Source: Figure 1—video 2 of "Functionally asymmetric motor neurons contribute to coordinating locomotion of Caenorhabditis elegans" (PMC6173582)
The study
The authors use optogenetics, behavioural tracking and calcium imaging in the nematode Caenorhabditis elegans to ask what the AS motor neurons, a class of cholinergic motor neurons in the ventral nerve cord, do in locomotion.

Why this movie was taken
It tests strong activation of these neurons in a freely moving animal. The worm expresses Chrimson, a red-light-activated channel that depolarizes neurons, in AS motor neurons (a subtractive genetic strategy; some head and tail cholinergic neurons may also express it). It was raised with all-trans retinal, the cofactor the channel needs. Single greyscale view of one worm (dark) on an agar plate; no fluorescence is shown. A "Red light" label marks illumination (650 nm, 1.8 mW/mm2). The stated protocol is 20 s without red light, 20 s with it, then 20 s without; the caption mentions only before and during. Playback is 3x real speed (75 frames/s). No clock or scale bar is visible in the frames supplied.

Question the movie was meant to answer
How do the worm's posture and crawling compare before and during red light?

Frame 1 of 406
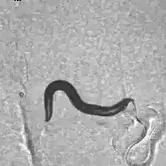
The worm crawls by passing alternating dorsal and ventral bends along its body. From other work, cholinergic motor neurons in the ventral nerve cord excite body-wall muscle on one side, while GABAergic D-type neurons, driven by those cholinergic cells, relax the opposite side. A- and B-type neurons mainly serve backward and forward crawling respectively. The AS neurons, 11 cells spaced along the cord, synapse onto dorsal muscle and onto the VD neurons that inhibit ventral muscle. Chrimson, made functional by retinal, will let red light depolarize them together, testing what happens when their normally patterned drive becomes sustained. Excess dorsal contraction is a reasonable expectation, but unspecific expression in head or tail neurons could contribute.

No red-light label is readable here, so this is the baseline state by the protocol. The muscles hold an ordinary crawling posture: one deep bend behind the blunter end, probably the head, and a shallower opposite bend toward the thin, whip-like tail. Opposite sides are thus contracted at different body levels, as expected of a propagating wave. The sinuous groove in the agar beyond the tail suggests the worm recently crawled forward from there, though one frame cannot show motion. Which side is dorsal is not resolvable.

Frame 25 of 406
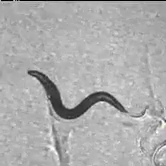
The worm is crawling forward: the bending wave starts at the head and passes toward the tail, pushing against the agar. The leading end swings from one side to the other and curls into a new bend, which then settles behind the head and deepens. The earlier deep bend moves from the anterior body into the posterior half, while the bend ahead of the tail is lost, and the tip begins to turn back again. That is roughly three quarters of an undulation cycle in about 2.4 s if the movie covers 40 s.

From other work, B-type neurons mainly drive this forward wave, helped by local stretch feedback and D-type cross-inhibition. AS neurons probably contribute phased dorsal excitation here, but posture alone cannot isolate it. No light label is readable, so this serves as the unstimulated reference: intact propagation and alternation on both sides, at about 0.1 body lengths per second.

The leading end supports the earlier head assignment, and a curved groove lengthens behind the departing tail as it withdraws along its own track.

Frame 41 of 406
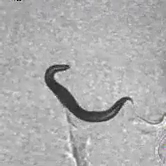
The worm is still crawling forward but is probably steering: the head swings out, reverses, then curls quickly into a hook of more than a right angle, much deeper than its earlier head bends. Behind it, the older bends keep moving tailward. The midbody bend broadens into the posterior half, and the opposite bend reaches the tail tip, which pulls clear of its groove.

The neck bend facing the other way flattens late in the interval, leaving the anterior trunk nearly straight between two bends on the same side. The muscles are therefore no longer alternating evenly. From other work, head and neck motor neurons such as SMD and RIV bias deep turns, while B-type and D-type neurons carry the trunk wave, so a strong head command is a plausible cause.

No light label is readable and, by the protocol, this precedes stimulation. A single deep bend is therefore not evidence of AS activation. Now clear of the agar groove, the tail is seen to end in a short, thin point of its own.

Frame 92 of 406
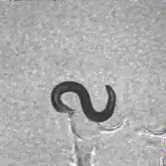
The worm makes a forward omega turn, a steep steering manoeuvre that redirects its path, then resumes crawling. The head hook briefly opens as the two same-side bends merge into a broad C. The same side then contracts strongly and the head folds back until it crosses the rear body. As the head slides past, it curls the opposite way, and that curl grows into a deep neck bend while the omega bend travels into the posterior half, drawing the tail around the loop. The front trunk ends up pointing roughly opposite to its earlier heading.

In other work omega bends are usually ventral and involve RIV and SMDV neurons, so the inside of the loop is probably ventral and the new neck bend dorsal. That could later help judge a dorsal bias. No reversal precedes the turn.

No light label is readable, so the turn is probably spontaneous. It shows that strong, one-sided coiling can occur at baseline, yet alternation and wave propagation recover.

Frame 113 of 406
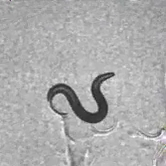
The worm has resumed ordinary forward crawling after the omega turn, and its head sets the next half-cycle. The head first curls further into the neck bend, probably dorsal, with a brief loosening at the tip. It then flips outward quickly and builds an opposite bend, probably ventral, on the same side as the omega bend. This slow bending and fast reversal fits other work describing the head as a relaxation-type oscillator, in which proprioceptive feedback triggers the switch.

The old neck bend now lies at midbody, while the omega bend nears the tail. Both bends stay almost fixed against the agar marks as the trunk slides through them and the tail withdraws along its groove, so the muscle wave converts to thrust with little slip. B-type neurons, with AS and D-type neurons, probably maintain this alternation.

No light label is readable. Both sides still contract and release, giving no sign of sustained dorsal drive.

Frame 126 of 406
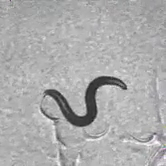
The worm first crawls forward, then nearly stalls while its head keeps moving. The head tip flicks briefly toward the probably dorsal side, then swings quickly into the opposite bend, which deepens as the tail withdraws along its groove. Propagation then slows sharply: the midbody bend and tail barely shift against the agar marks, while the head bend opens late into a broader arc and the tip reaches outward.

The head and trunk are thus briefly uncoupled. In other work, head motor circuits can produce searching movements while descending drive to the ventral cord weakens. Reduced AVB/B-type drive is a plausible cause of this short slowdown, and a pause before a reversal is another.

No light label is readable, so an AS effect cannot be inferred. The worm keeps its alternating bends, with opposite contractions at neck, midbody and tail, so the muscles show neither general relaxation nor a whole-body dorsal coil.

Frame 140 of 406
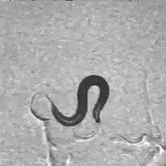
The worm ends its stall by going forward, making a second deep turn, probably ventral. The head curls slowly at first, then quickly folds into a hook while the tail starts to withdraw along its groove. The head then slides back beside the trunk, and its tip begins to turn the opposite way. The neck bend becomes a tight U, while this bend and the midbody bend stay nearly fixed against the agar marks, so the trunk again slides through them with little slip. This argues against the pause having been the prelude to a reversal.

Strong ventral head and neck drive (SMDV or RIV, from other work) probably deepened the bend, with restored B-type drive moving the trunk.

No light label is readable. If the movie spans the full 60 s, light would begin around frame 135; if only 40 s, around frame 203. Either way, the tip's reversal shows that alternation persists, with no dorsal coil or arrest.

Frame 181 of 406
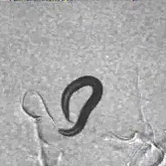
The worm turns its curl into a second omega turn, but its trunk nearly stops before the turn is finished. The head's earlier reversal toward the probably dorsal side stays weak: the anterior straightens, then quickly hooks back to the probably ventral side. This hook merges with the older ventral bend, the rear dorsal bend is lost as the tail leaves its groove, and head and tail meet in a closed loop. The head then turns along the tail and slides past, leaving a shallow dorsal neck bend, and its tip curls ventrally again.

The head oscillator is thus still switching sides, but with a ventral bias, probably from SMDV or RIV as before. Contact with the tail may also have helped deflect the head. The trunk slides forward while the loop closes, then hardly advances during about the last second while the head keeps moving. As in the earlier stall, head movement is briefly uncoupled from the trunk wave; weaker AVB/B-type drive or resistance from body contact could explain it.

No light label is readable. One-sided looping alone cannot indicate AS activation, and this loop is on the side opposite to the expected dorsal contraction, if the side assignment holds.

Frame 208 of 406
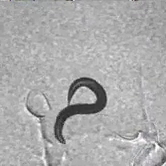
The worm extends its ventral turning with one more head bend, then leaves the coil through a strong bend to the other, probably dorsal, side. The head first hooks ventrally again, overlaps the tail and closes the body into a ring. It then reverses quickly and pushes out past the tail. The new dorsal bend starts at the tip and deepens as it spreads into the neck, while the ventral loop moves rearward and the trunk again slides past the tail. The head oscillator therefore still switches sides, and forward drive, probably from B-type neurons, carries its bends back. The sequence matches the exit from the first omega turn.

No light label is readable and the agar is no brighter than before, so this dorsal bend is best read as unstimulated. The rear body still holds its ventral bend, so there is no whole-body dorsal contraction. A strong dorsal exit bend can therefore arise without imposed AS drive, and similar bends under light will not by themselves show its effect.

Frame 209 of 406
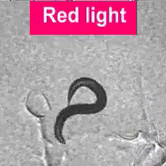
The red-light label now appears, but the worm's body has not yet responded: it keeps the same dorsal head and neck bend (if the side assignment holds) and ventral loop behind it. The agar does not brighten in this frame, so the label alone does not prove that light has reached the worm. Once it does, Chrimson should open and let cations depolarize the AS neurons along the ventral cord together, replacing their normally phased activity with sustained drive. The channel opens within milliseconds in other work, but transmitter release and slow muscle contraction probably need longer than this single frame, roughly 0.1 s if the movie covers 40 s.

The label's onset near the halfway point fits the 40 s version. Both omega turns and the dorsal exit bend therefore arose without light.

This posture is a useful starting point. Dominant dorsal excitation, with VD neurons inhibiting ventral muscle, should open the ventral loop and deepen or spread the dorsal bend.

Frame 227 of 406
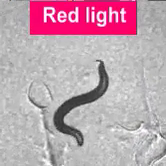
The worm's body shortens abruptly, the first change that coincides with the light. For about 1 s after the label the worm keeps leaving its coil as before: the head curls further toward the probably dorsal side and the neck bend becomes a U, with no change in length. Then the whole agar field brightens, probably the moment red light reaches it. Within about 0.3 s the body is about 6% shorter, and the tapered tail is drawn into a blunt stub with a thin tip. The ventral loop and neck U open, and the trunk sweeps sideways off its track as it speeds up from about 0.03 to 0.08 body lengths per second. Late and quickly, the head tip flips ventrally.

In other work, activating all cholinergic motor neurons contracts body-wall muscle and shrinks the worm (PMC4731793). Chrimson-driven acetylcholine release is therefore the likely cause, although brighter light could hide a little of the thin tail tip. AS output to dorsal muscle with VD inhibition ventrally predicts bending more than even shortening, so head and tail cholinergic neurons that may also express Chrimson could contribute.

Ventral opening alone is not diagnostic, since the first omega turn ended similarly without light. The ventral flip shows that head muscles still alternate.

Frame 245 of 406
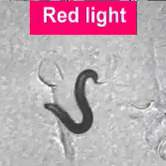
Light-driven AS activity, about 1 to 2.6 s after the agar brightened (if the movie covers 40 s), still does not hold the trunk dorsally contracted: the worm completes another half-cycle and crawls forward at about 0.1 body lengths per second. The body stays about 8% shorter than before light, so added muscle tone persists beneath the wave. The ventral flip of the head, if the side assignment holds, grows quickly into a hook and then a deep U that comes to lie in the anterior trunk, so ventral trunk muscle can still contract despite the expected VD inhibition. The preceding dorsal bend passes rearward and ends as a tight curl near the tail, replacing the ventral rear bend. Late and fast, the head swings outward, opening the U toward the dorsal side.

B-type drive and D-type cross-inhibition probably still pattern the wave, with AS depolarization added to it. The tail curl is tighter than any earlier tail bend, so AS or other tail cholinergic output may sharpen it, though ordinary propagation brings that bend there. The ventral U is as deep as the turns before light, so no dorsal bias is evident yet. Whether the new dorsal head swing becomes exaggerated or persists is the next test.

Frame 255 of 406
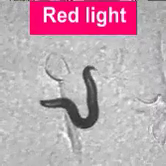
The worm adds another half-cycle of its forward wave, so AS depolarization, about 2.6 to 3.6 s after the agar brightened (if the movie covers 40 s), changes muscle tone without stopping alternation: the body remains about 8% shorter than before light. The head's swing toward the probably dorsal side spreads back into a clear neck bend, building mostly in the first part of the interval and then slowing, with the head itself nearly straight. The ventral U moves to about midbody and its arms come closer together, so ventral muscle there is not being overridden by VD inhibition. The dorsal tail curl shrinks as the tail withdraws along its track, so any sharpening by AS output is not held in place.

The new dorsal neck bend could include AS excitation of anterior dorsal muscle, but it is shallower than the dorsal exit bend before light. B-type drive, D-type cross-inhibition and stretch feedback probably still set the phase. A bend that deepens in place and fails to alternate would be the sign of AS dominance.

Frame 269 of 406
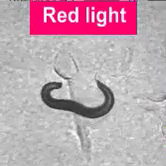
The worm makes a new head bend toward the probably ventral side, about 3.6 to 5 s after the agar brightened (if the movie covers 40 s), so sustained AS drive has not locked the anterior into dorsal contraction. The head flips early and quickly grows a deep hook. The dorsal neck bend flattens to a slight curve instead of deepening as it passes back, and the ventral U broadens into the posterior half as the tail's dorsal curl disappears. Ventral contraction now dominates both ends, much as it did just before the first omega turn.

If the side assignment holds, weakening dorsal curvature is opposite to simple AS dominance; a ventral command through SMDV or RIV is more likely. If the sides are reversed, the same posture would fit a growing dorsal bias, so the assignment is now critical.

The body is still about 7% short, and its rear bend shifts sideways against the agar marks as it opens, so the wave is converted to thrust less cleanly than in the crawling before light.

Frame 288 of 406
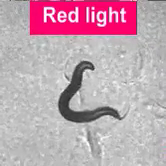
The worm releases its ventral head hook instead of folding into another omega turn, so the wave keeps alternating about 5 to 7 s after the agar brightened (if the movie covers 40 s). The body also relaxes partly, from about 7% to about 4% shorter than before light, so the initial contraction eases while the label stays on. The head first extends, then swings quickly toward the probably dorsal side. Its tip soon curls ventrally again, leaving only a shallow dorsal neck bend while the ventral bend moves from the anterior to midbody.

The slight dorsal curve in the trunk reaches the tail and sharpens there as the rear ventral bend disappears. Its weakening earlier was therefore not a lasting loss of dorsal contraction. AS excitation and VD inhibition could strengthen this tail bend, but ordinary propagation predicts it too.

The tail sweeps sideways off its former path rather than withdrawing along it, so the rear body slips and pushes poorly. Imposed AS drive mistimed with the B-type wave is one possible cause; simple unfolding of a deep turn is another. No sustained dorsal coil or arrest has developed.

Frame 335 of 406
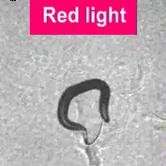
Under light (about 7 to 11.5 s after the agar brightened, if the movie covers 40 s), the worm crawls slowly and circles almost in place because contraction on one side outweighs the other. The head hooks toward the probably ventral side, swings outward, hooks again quickly by mid-interval, then straightens more slowly. The outward swing leaves only a shallow opposite neck bend, which flattens as it passes back, so the neck and rear trunk now curve the same way with a nearly straight stretch between. The trunk hardly advances for about 1 s around the second hook, while the head keeps moving. The tail joins this curve briefly, sweeps outward, then recurls the opposite way.

The head oscillator and, after the pause, rearward propagation therefore persist, probably with B-type drive, but one half-cycle barely reaches the trunk. If the inside is dorsal, AS excitation of dorsal muscle plus VD inhibition would explain this; if ventral, steering neurons such as SMDV or RIV explain it better. The ventral assignment rests only on omega-turn convention, so neither is excluded, and similar coiling and pausing before light keep spontaneous turning plausible.

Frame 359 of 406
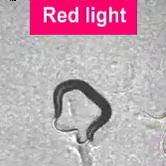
The worm keeps crawling slowly forward in a tight loop about 11.5 to 14 s after the agar brightened (if the movie covers 40 s), with its wave still contracting one side far more than the other. The head swings outward briefly, hooks inward quickly, then carries that bend back into the neck while its tip extends outward again. The outward swing again leaves almost no bend: the trunk between the new neck bend and the older inward bend is nearly straight.

The tail now withdraws along its own groove, so thrust recovers at the rear, but the older bend shifts backward against the agar as it passes, so some of the wave slips.

Repeated loss of the same half-cycle makes a lasting bias likelier than one steering turn. Sustained AS excitation of dorsal muscle, with VD inhibition ventrally, would produce it if the inside is dorsal; ventral steering drive remains the alternative. Continuing head alternation suggests that any AS effect biases the wave without stopping it.

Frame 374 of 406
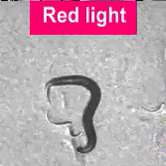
The worm gets the previously lost half-cycle back into its trunk, about 14 to 15.5 s after the agar brightened (if the movie covers 40 s), so sustained AS drive has not abolished bending toward the outer side. The head swings outward and extends first. It then curls quickly inward into a deep hook, leaving a clear outward bend in the neck. The older inward bend moves to about midbody and the rear trunk straightens, while the tail keeps withdrawing along its groove. The midbody bend shifts only modestly against the agar marks, so thrust is reasonably effective.

B-type drive, D-type cross-inhibition and stretch feedback probably still carry this wave. The outward bend remains shallower than the inward ones, compatible with AS excitation and VD inhibition if the inside is dorsal, or with ventral steering if it is not. This recovery weakens my suggestion of a lasting bias: one side is favoured intermittently, not locked in contraction.

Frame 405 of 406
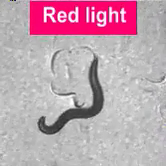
The worm completes nearly a full forward cycle about 15.5 to 18.5 s after the agar brightened (if the movie covers 40 s), so its motor circuit still alternates sides despite sustained AS drive. The head releases its inward hook, swings outward to leave a shallow neck bend, then curls quickly inward again. The former hook now forms the main inward bend near midbody, the older inward bend runs off the tail, and the tail withdraws along its groove. The body remains about 4% shorter than before light. B-type drive with D-type cross-inhibition probably carries this wave.

Inward bends are still deeper than outward ones, as AS excitation of dorsal muscle plus VD inhibition would predict if the inside is dorsal; without a firm side assignment, steering drive fits too. The worm deviates from even crawling under light, but it also coiled deeply before it. This animal therefore shows persistent, lopsided propagation without arrest, and the movie ends with the light on, leaving recovery untested.

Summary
Crawling depends on a head oscillator whose bends pass tailward. From other work, B-type neurons mainly drive the forward wave, while D-type neurons relax the opposite side. AS neurons excite dorsal muscle and the VD neurons that inhibit ventral muscle. The following times assume the movie covers 40 s.

Before light, the worm crawled forward with alternating bends and little slip. It made two deep same-sided omega turns (about 4–9 and 14–18 s), separated by normal crawling and a brief stall (about 12 s); the trunk also nearly stopped late in the second turn. The label came on at about 20.5–21 s (frame 209), as it was leaving that turn, but the agar brightened only about 1 s later (frame 219), probably when light reached it. Within about 0.3 s the body shortened by about 6% and the tail became blunt. It was about 8% short by frame 245, then eased to about 4% short to the end. Fairly ordinary bends continued until about 25 s. From about 26 s bending became strongly lopsided, and from about 28 to 35 s the worm crawled slowly in a tight curve: the head kept swinging both ways, but outward bends faded in the trunk. From about 35 s, a clear outward bend returned and alternating waves continued. The worm was never paralysed or locked in a dorsal coil.

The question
The movie answers partly. The clearest change under light is an abrupt, lasting shortening of the body, timed to the brightening of the field. Forward waves persisted, and speed was not lower overall: about 0.04 body lengths per second before light and 0.05 under it, with the slowest stretches during turning in both. Bending was often lopsided: one side repeatedly bent more deeply, as the notes for frames 269–359 describe, and frame 405 still shows deep inward bends. Frames 1 and 126 show more even alternation before light. However, the worm also coiled deeply before light, so deep bending itself was not new. The favoured side was also the side of the earlier omega turns, and dorsal and ventral cannot be told apart. The timing makes Chrimson-driven contraction likely, but the movie cannot show which neurons caused it, or whether the lopsided bending was a dorsal bias due to AS activation.

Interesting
1. The body shortened as the field brightened, and the trunk slipped sideways most at about frames 219–277. Cholinergic activation contracts the body in other work (PMC4731793), but AS neurons should mainly bend it, so head or tail cells expressing Chrimson may contribute. In the study's movie of AS activation by ChR2, body length showed no comparable fall. Some slip had begun before the brightening, as the deep turn unfolded. Confidence: moderate for the shortening, low for its source. Test: measure length and slip with and without retinal, and with light confined to midbody.

2. Head swings outlasted trunk bends. Under light, the head kept alternating while outward half-cycles faded in the trunk. AS drive may oppose propagation on one side, though steering is possible. Confidence: moderate for the pattern, low for the cause. Test: measure curvature along the body in many worms with and without retinal, marking the vulva to identify ventral.

3. The worm made two same-sided omega turns without a preceding reversal in 20 s before light. This could be individual turning bias or weak Chrimson activation by viewing light. Confidence: high for the turns, low for the cause. Test: vary viewing wavelength and intensity, with no-retinal controls.

